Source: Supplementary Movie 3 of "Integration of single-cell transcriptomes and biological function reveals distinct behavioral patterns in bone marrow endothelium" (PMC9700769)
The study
The authors trace, sort and culture primary endothelial cells from the bone marrow of adult Tie2-CreERT2;Rosa26-tdTomato mice. After tamoxifen, endothelial cells carry tdTomato (red). Endomucin (Emcn), known in vivo from venous/sinusoidal but not arterial endothelium, is used to sort them.

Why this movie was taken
It is a Matrigel tube (cord) formation assay, a standard in vitro angiogenesis test. There are eight panels. Top: T0tdT+ (sorted directly from fresh marrow), P0tdT+ (sorted after two weeks of whole-marrow culture), P0Emcn+, P1Emcn+. Bottom: P0Emcn-, P1Emcn-, P2Emcn-, P3Emcn-. P0 to P3 are passage numbers; P1 and later Emcn panels are probably cells grown on as sorted populations. Cells were seeded on growth factor-reduced Matrigel in small round wells. Images are stitched maximum-intensity projections, taken every 45 min. Each panel has its own clock in hours; the clocks are not synchronised, and some panels already show a late time in the first frame. Each panel has a scale bar; its length is not printed (200 µm in the related figures).

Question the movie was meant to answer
How do the sorted populations arrange themselves on Matrigel over time, and does this differ with source, Emcn status or passage?

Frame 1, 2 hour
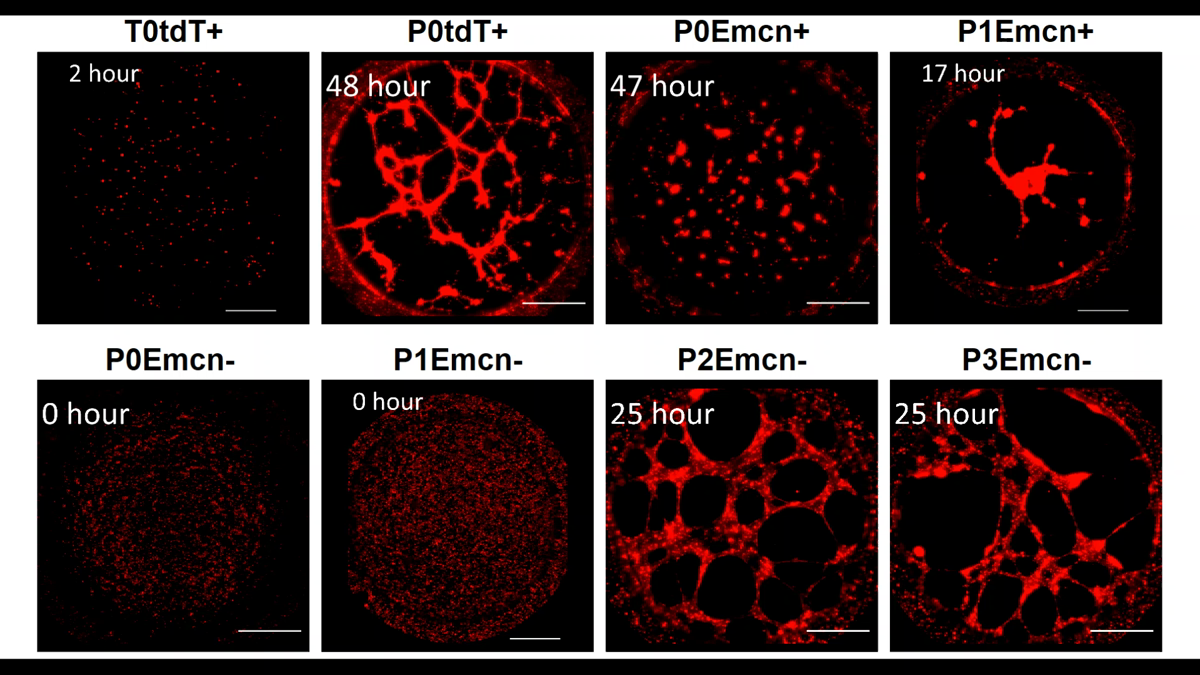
Marrow endothelial cells, permanently marked with tdTomato by Tie2-CreERT2 recombination, have been placed on a laminin- and collagen IV-rich basement membrane gel. On such gels, endothelial cells typically attach through integrins, pull on the matrix and one another, migrate along the tensed tracks, and join into cords through junctions such as VE-cadherin. The assay tests whether this self-organisation depends on source, Emcn status or passage; tdTomato reports lineage and position, not current Tie2 activity or a lumen.

The populations are caught at different stages. Freshly sorted T0tdT+ cells at 2 h are sparse and separate, and P0Emcn- and P1Emcn- cells at 0 h are still dispersed, with P1 much denser, so none has yet organised. By 25 h, P2Emcn- and P3Emcn- cells have gathered into cords enclosing cell-free spaces, P3 less evenly. P0tdT+ cells at 48 h hold thick nodes joined by cords, some ending blindly, which could mean incomplete joining or later breakage. P0Emcn+ cells at 47 h sit in isolated clumps, so cohesion has outlasted or outcompeted bridging, whereas P1Emcn+ cells at 17 h have one large aggregate with radiating arms, probably drawn in by contraction. Cell density and elapsed time differ, so Emcn status alone cannot yet explain these contrasts.

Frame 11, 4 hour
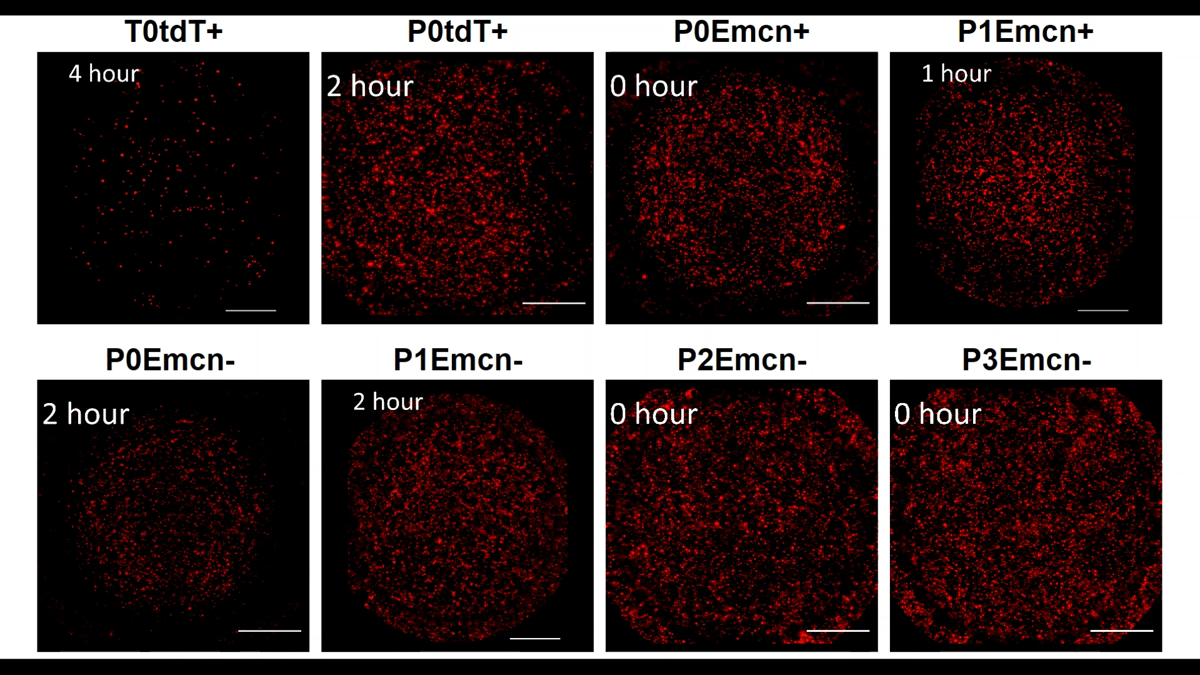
All the cultured populations are now seen as dispersed single cells or tiny groups, before any cords exist. The networks and clumps did not dissolve: the clocks of five panels have restarted (48 to 2 h in P0tdT+, 25 to 0 h in P2 and P3Emcn-), so the earlier views were probably these wells' later outcomes.

Only three panels run forward. P1Emcn- cells go from a fine, even scatter to a slightly coarser grain by 2 h, consistent with attachment and neighbours beginning to pull together. P0Emcn- cells stay single, but their sheet draws in slightly at its margin. T0tdT+ cells are still separate at 4 h, yet those in the inner, denser part of the well have begun drifting toward its centre while the outer, sparser cells hold still. Closely spaced cells therefore probably already feel one another, through gel traction or by sliding on a slightly dipped gel.

P0Emcn+ and P1Emcn+ cells start numerous and close together, P1 densest centrally. Their later clumps therefore cannot be put down simply to sparse seeding; stronger cohesion or contraction, weaker matrix attachment or cell loss remain possible.

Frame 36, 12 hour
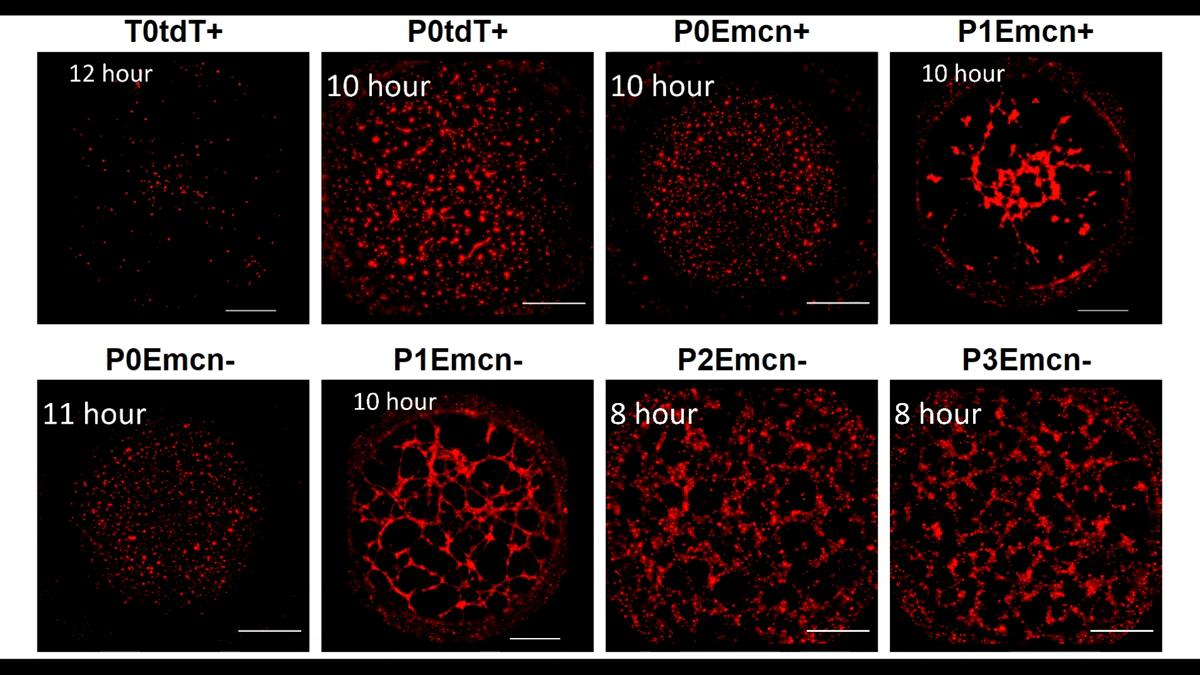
Both P1 populations organise fastest, and too fast for division to explain, so migration, traction and adhesion are probably doing the work. P1Emcn- cells already form a fine mesh by 4 h. By 9-10 h it has coarsened into thick cords around larger cell-free spaces, probably as weak links retract or merge. P1Emcn+ cells also gather by 4 h, but they draw into a thick central mesh, leaving outlying clumps and thin, beaded strands. This supports inward contraction outpulling the peripheral links, helped by the denser centre at seeding.

P2 and P3Emcn- cells are slower, clustering at about 4-5 h and building ragged, partly joined cords by 8 h.

P0 cells instead compact into islands. P0Emcn+ and P0Emcn- islands stay separate, while their whole sheets draw inward by about a tenth in radius. P0tdT+ islands are the largest, and by 9-10 h a few stretch into short bars or put out arms. In P0Emcn+, clumping precedes any network, so cohesion outcompetes bridging rather than outlasting it. T0tdT+ cells near the centre keep converging while outer cells stay put, and about a quarter of the outer ones vanish in place. So far, passage separates behaviour more than Emcn status, although density still confounds this.

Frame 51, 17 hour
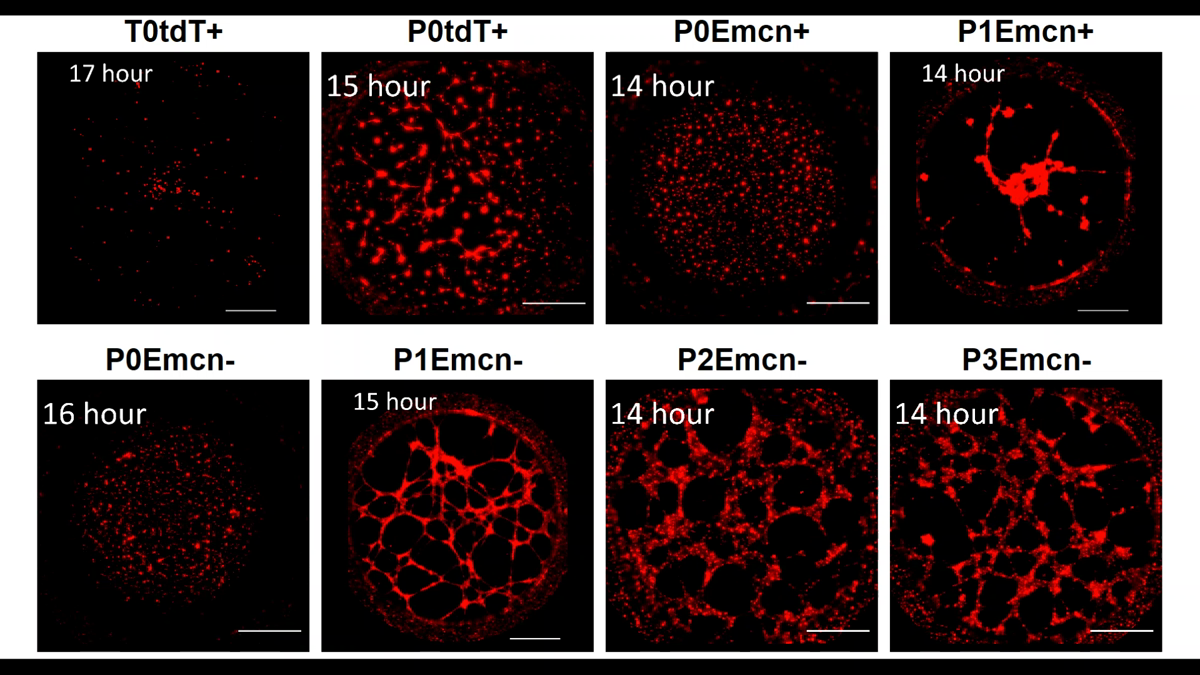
The two P1 populations now diverge, which weakens my view that passage is the main divider. P1Emcn+ cells keep pulling inward: between 10 and 14 h their central mesh collapses into a compact mass with about one obvious gap left, while radial strands shorten or disappear and strand outlying clumps. P1Emcn- cells largely keep their network, with smoother, straighter cords, suggesting that tension is balanced across many anchored junctions. Uneven seeding could still contribute.

P2 and P3Emcn- cells are following the coarsening route later: by 14 h, small gaps have opened into broad, rounded spaces as cells gather into thicker walls. The two are still about equally open and broken up, so passage has not yet separated them.

P0tdT+ cells now move further from the other P0 populations. Their islands become fewer and larger, and the arms begun by 9-10 h lengthen and join neighbours by 14-15 h, so clumping can precede bridging. Mixed cell types or larger islands might help. P0Emcn+ and P0Emcn- islands merge only modestly, their number falling by about a fifth. T0tdT+ cells at the centre tighten into a loose cluster, while the outer cells stay separate and still.

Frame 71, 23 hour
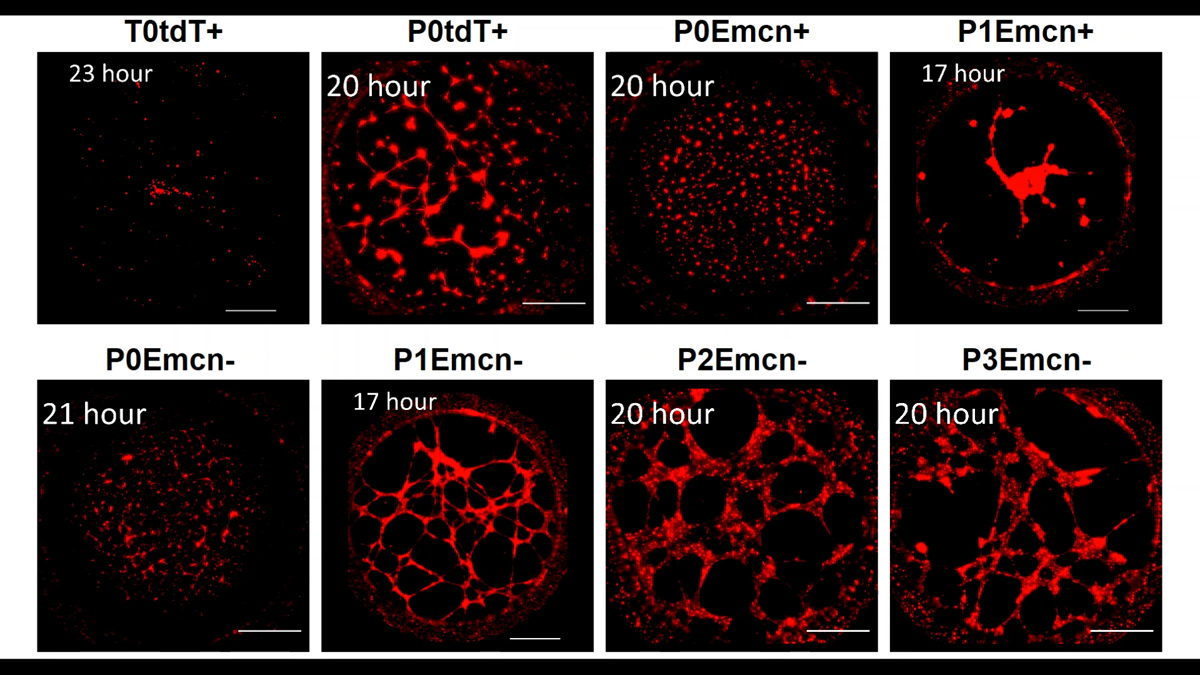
P0tdT+ cells turn scattered islands into a partial network between 15 and 20 h. Neighbouring islands merge into thick nodes, while stretched cords now join many of them, probably because larger clumps pull harder on the gel and guide cells between them. The sparser side stays unconnected, so local density matters. P0Emcn+ islands become fewer and larger without bridging. P0Emcn- cells begin to differ: by 20-21 h some of their clumps have put out short branches that reach neighbours, the first sign of linking in this well.

P3Emcn- cells keep coarsening past a stable mesh. Thin links disappear, gaps merge into large voids, and cells gather into thick, spiky masses, most obviously from 18 to 20 h, suggesting that contraction is outpulling weak junctions or anchorage. P2Emcn- cells retain broad loops with smoother walls, so the same passage series differs in network stability.

P1Emcn+ cells have closed almost all of their last central gap by 17 h; P1Emcn- loops persist. Both P1 clocks then stop, so their later stability is unknown. T0tdT+ cells draw together only at the denser centre, supporting a spacing limit.

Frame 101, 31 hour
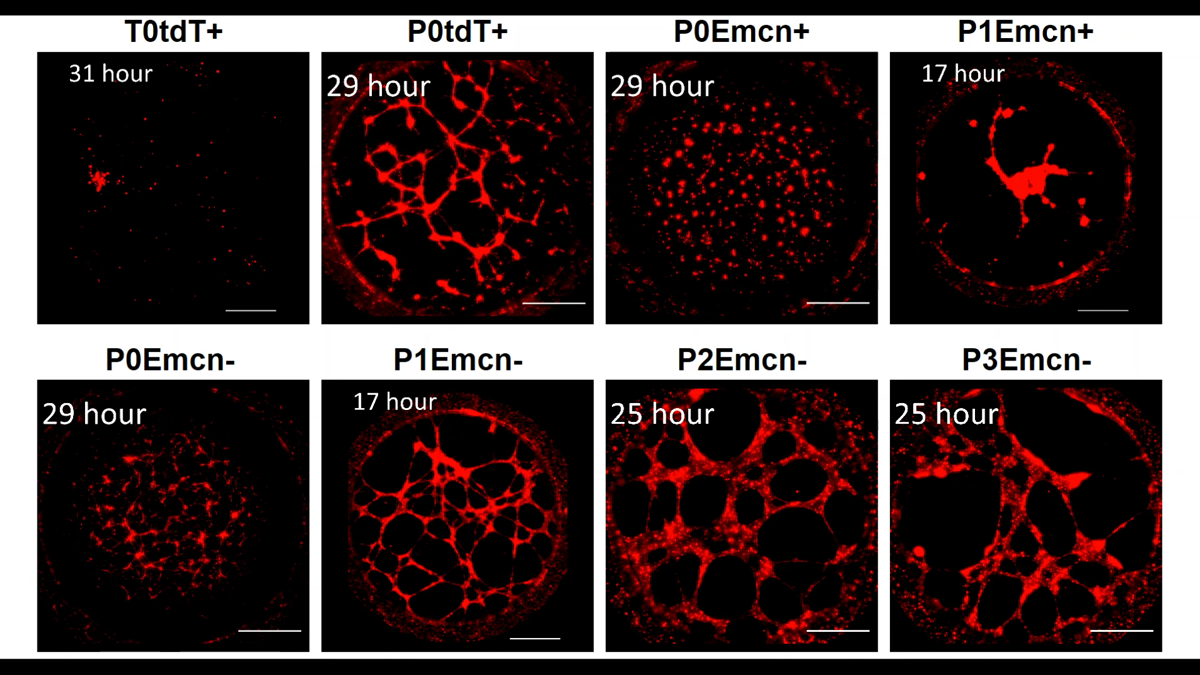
The P0Emcn- cells now extend the links begun at about 20 h: between about 23 and 29 h more clumps put out branches, and these meet into a fine, patchy web. P0Emcn+ islands, over the same hours, merely merge a little and stay rounded. My earlier grouping of these as clump-forming populations therefore no longer holds, although their density and clump size still differ.

P0tdT+ cells join their separate pieces, so that by 29 h most of the cells belong to one connected network of closed loops. Nodes and cords look slimmer from 27 h, but the image sharpens abruptly at that point, so this is mainly focus and not evidence of cells being pulled out of the nodes. Their sparser side also starts joining a few clumps, so low density delays bridging rather than forbidding it.

T0tdT+ cells at the centre compact, then travel together toward one side while most scattered cells hold position. This rules out simple stage drift; collective migration or a weakly attached cluster sliding on the gel could explain it.

P3Emcn- cells keep opening their largest void until about 23 h as strands along its edge pull back, then hold until the clock stops at 25 h. P2 keeps its loops.

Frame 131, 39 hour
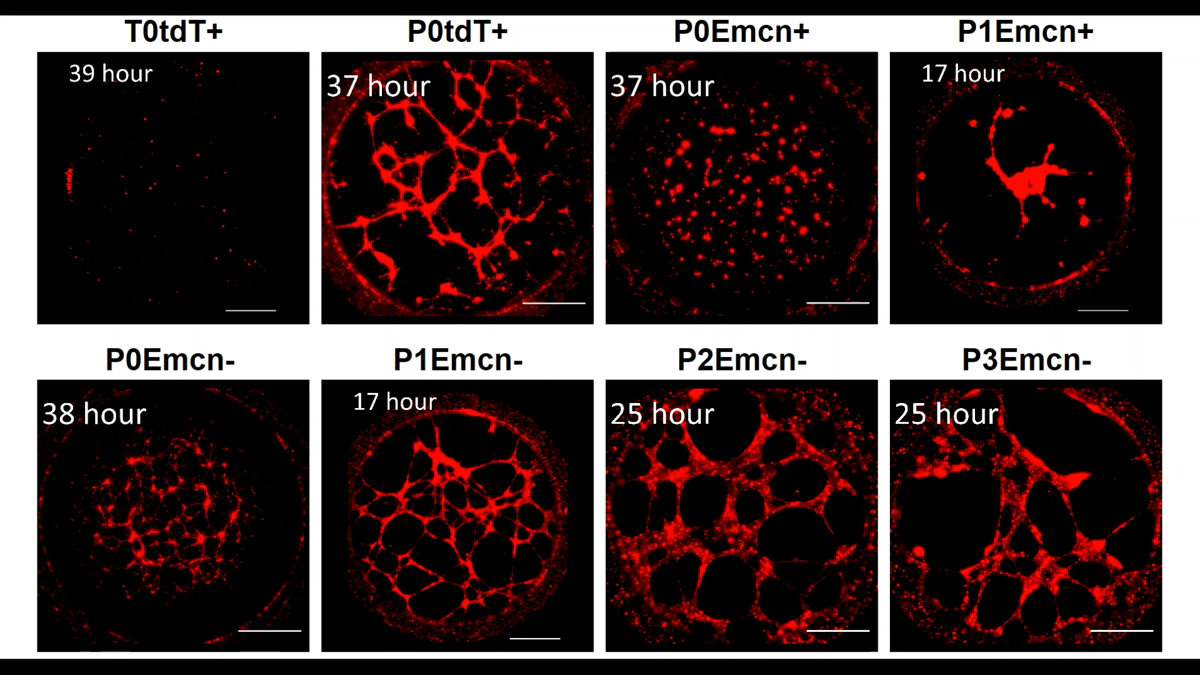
P0Emcn- cells turn their patchy web into a connected mesh between 29 and 38 h: branches join into continuous cords around small loops, and the outer edge draws in slightly. These cells are therefore slow to build a network rather than unable to. P0Emcn+ cells still do not bridge; islands fuse into fewer, larger, rounded bodies, some caught as touching pairs. This is what cell-cell cohesion winning over spreading on the gel would produce, though clump size and density still differ.

P0tdT+ cells hold their main loops while the cords thicken by about a fifth. Their sparse side strings clumps into thin, beaded links, supporting delayed bridging. The total tdTomato signal in the P0tdT+ and P0Emcn- wells also rises by about a fifth over these hours, while in P0Emcn+ it stays flat. Division could add cells to the networks, but spreading of stacked cells in a projected image, or brighter cells, would look similar.

The T0tdT+ cluster keeps travelling outward until about 35 h, then stops as a narrow band, probably pressed against the well wall. Such arrest fits a loosely anchored cluster sliding, although active migration remains possible. The other four clocks remain stopped.

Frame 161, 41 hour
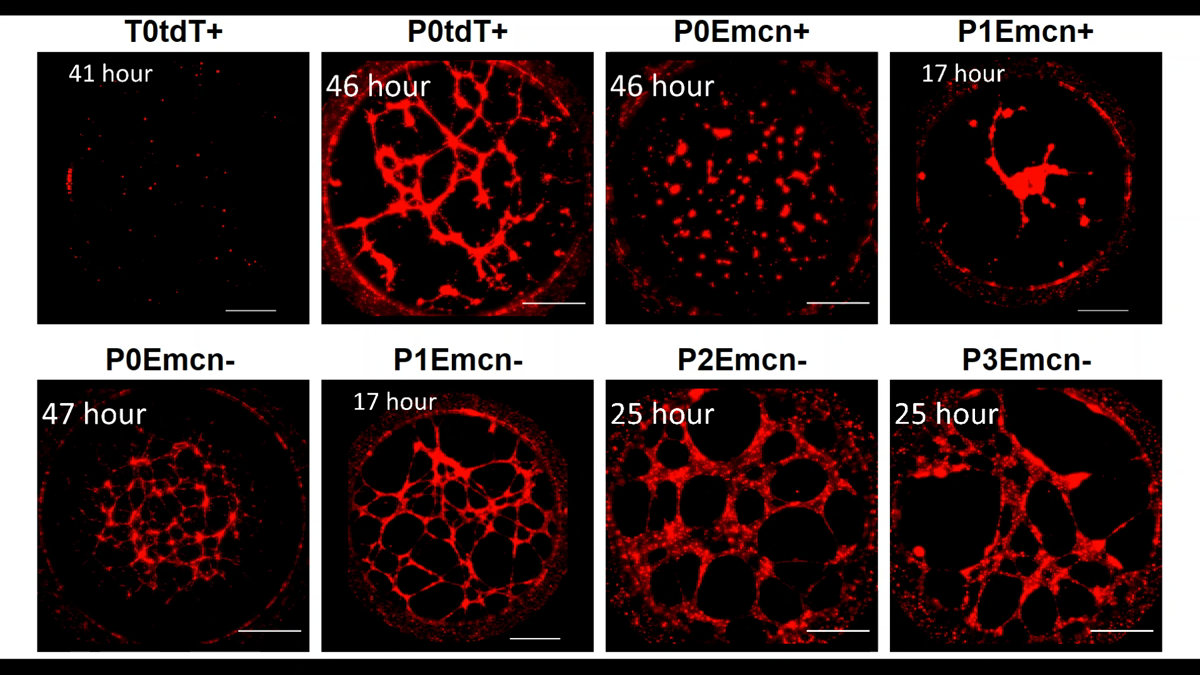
P0Emcn- cells are now refining their web rather than building it. Between 38 and 47 h small loops open into rounder, clearer ones, walls become more continuous, and the network's edge draws in slightly. This is the coarsening P1Emcn- cells completed within about 10 h, probably through the same balance of traction and junctional adhesion, but slowed by some difference in density or cell state. tdTomato signal in this well is now nearly double its level at 16-20 h, so cell gain may feed the web as well as rearrangement.

P0Emcn+ islands keep fusing into fewer, larger, sometimes irregular bodies, still without lasting bridges by 46 h and without gaining signal, so extra time alone does not rescue them. At both P0 and P1, then, Emcn- cells sustain networks while Emcn+ cells compact. That supports an Emcn-associated difference, though not that Emcn causes it, and single wells with uneven density limit the comparison.

P0tdT+ cells hold the same main loops for nine hours, but not passively: cords thicken a little and a small ring narrows by about a third, so cells fill in around stable junctions. On their sparse side, one set of beaded links firms into a continuous loop while other strings stay broken. The T0tdT+ band stays at the edge until its clock stops at 41 h.

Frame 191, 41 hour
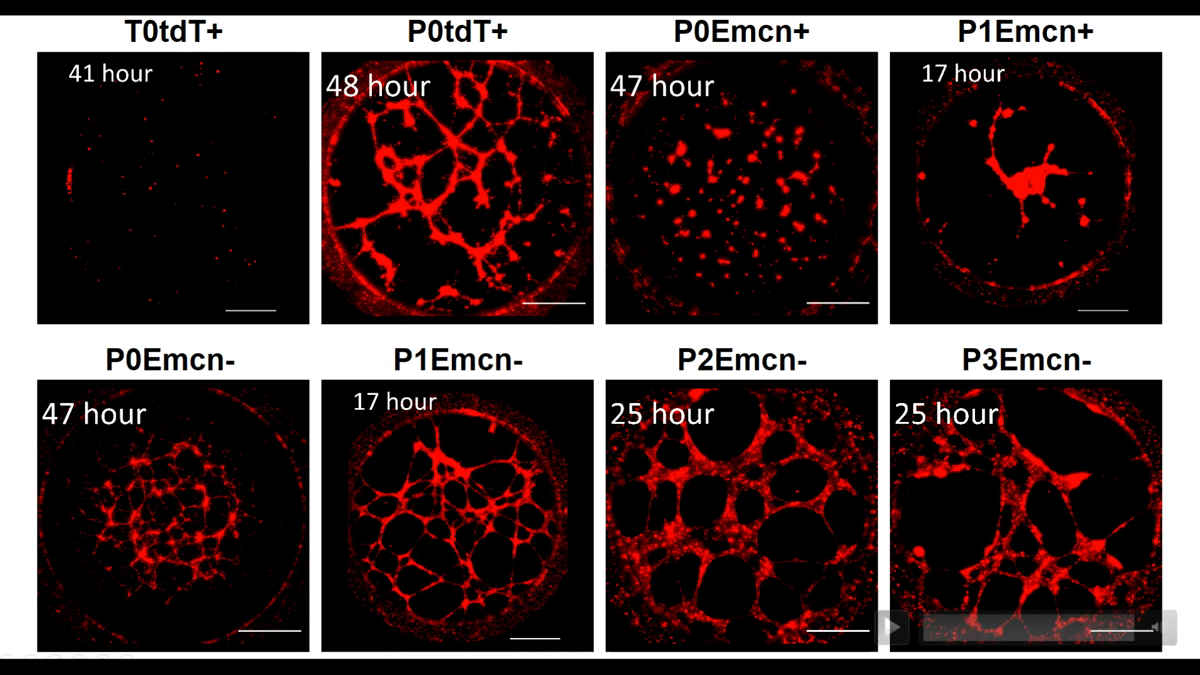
The cells show no large reorganisation here, and only the three long-running P0 wells add any last images. P0tdT+ cells keep the same loops, nodes and blind-ended cords from 46 to 48 h, P0Emcn+ cells remain as separate rounded islands to 47 h, and P0Emcn- cells keep their mesh, with its clock still reading 47 h. An hour or two is too short to prove a true steady state, but the P0tdT+ and P0Emcn+ cells have slowed greatly since their early clumping. The other five clocks have stopped, so their stillness says nothing about stability.

These endpoints match the late views that opened the movie, showing that those were the same wells' outcomes. They also help explain the blind-ended P0tdT+ cords: on the sparse side, where links formed late, incomplete joining is likelier than breakage.

Overall, Emcn- cells form networks at every passage, though slowly at P0 and unstably at P3, while Emcn+ cells compact. Cause remains untested, because density, timing and well number are not matched.

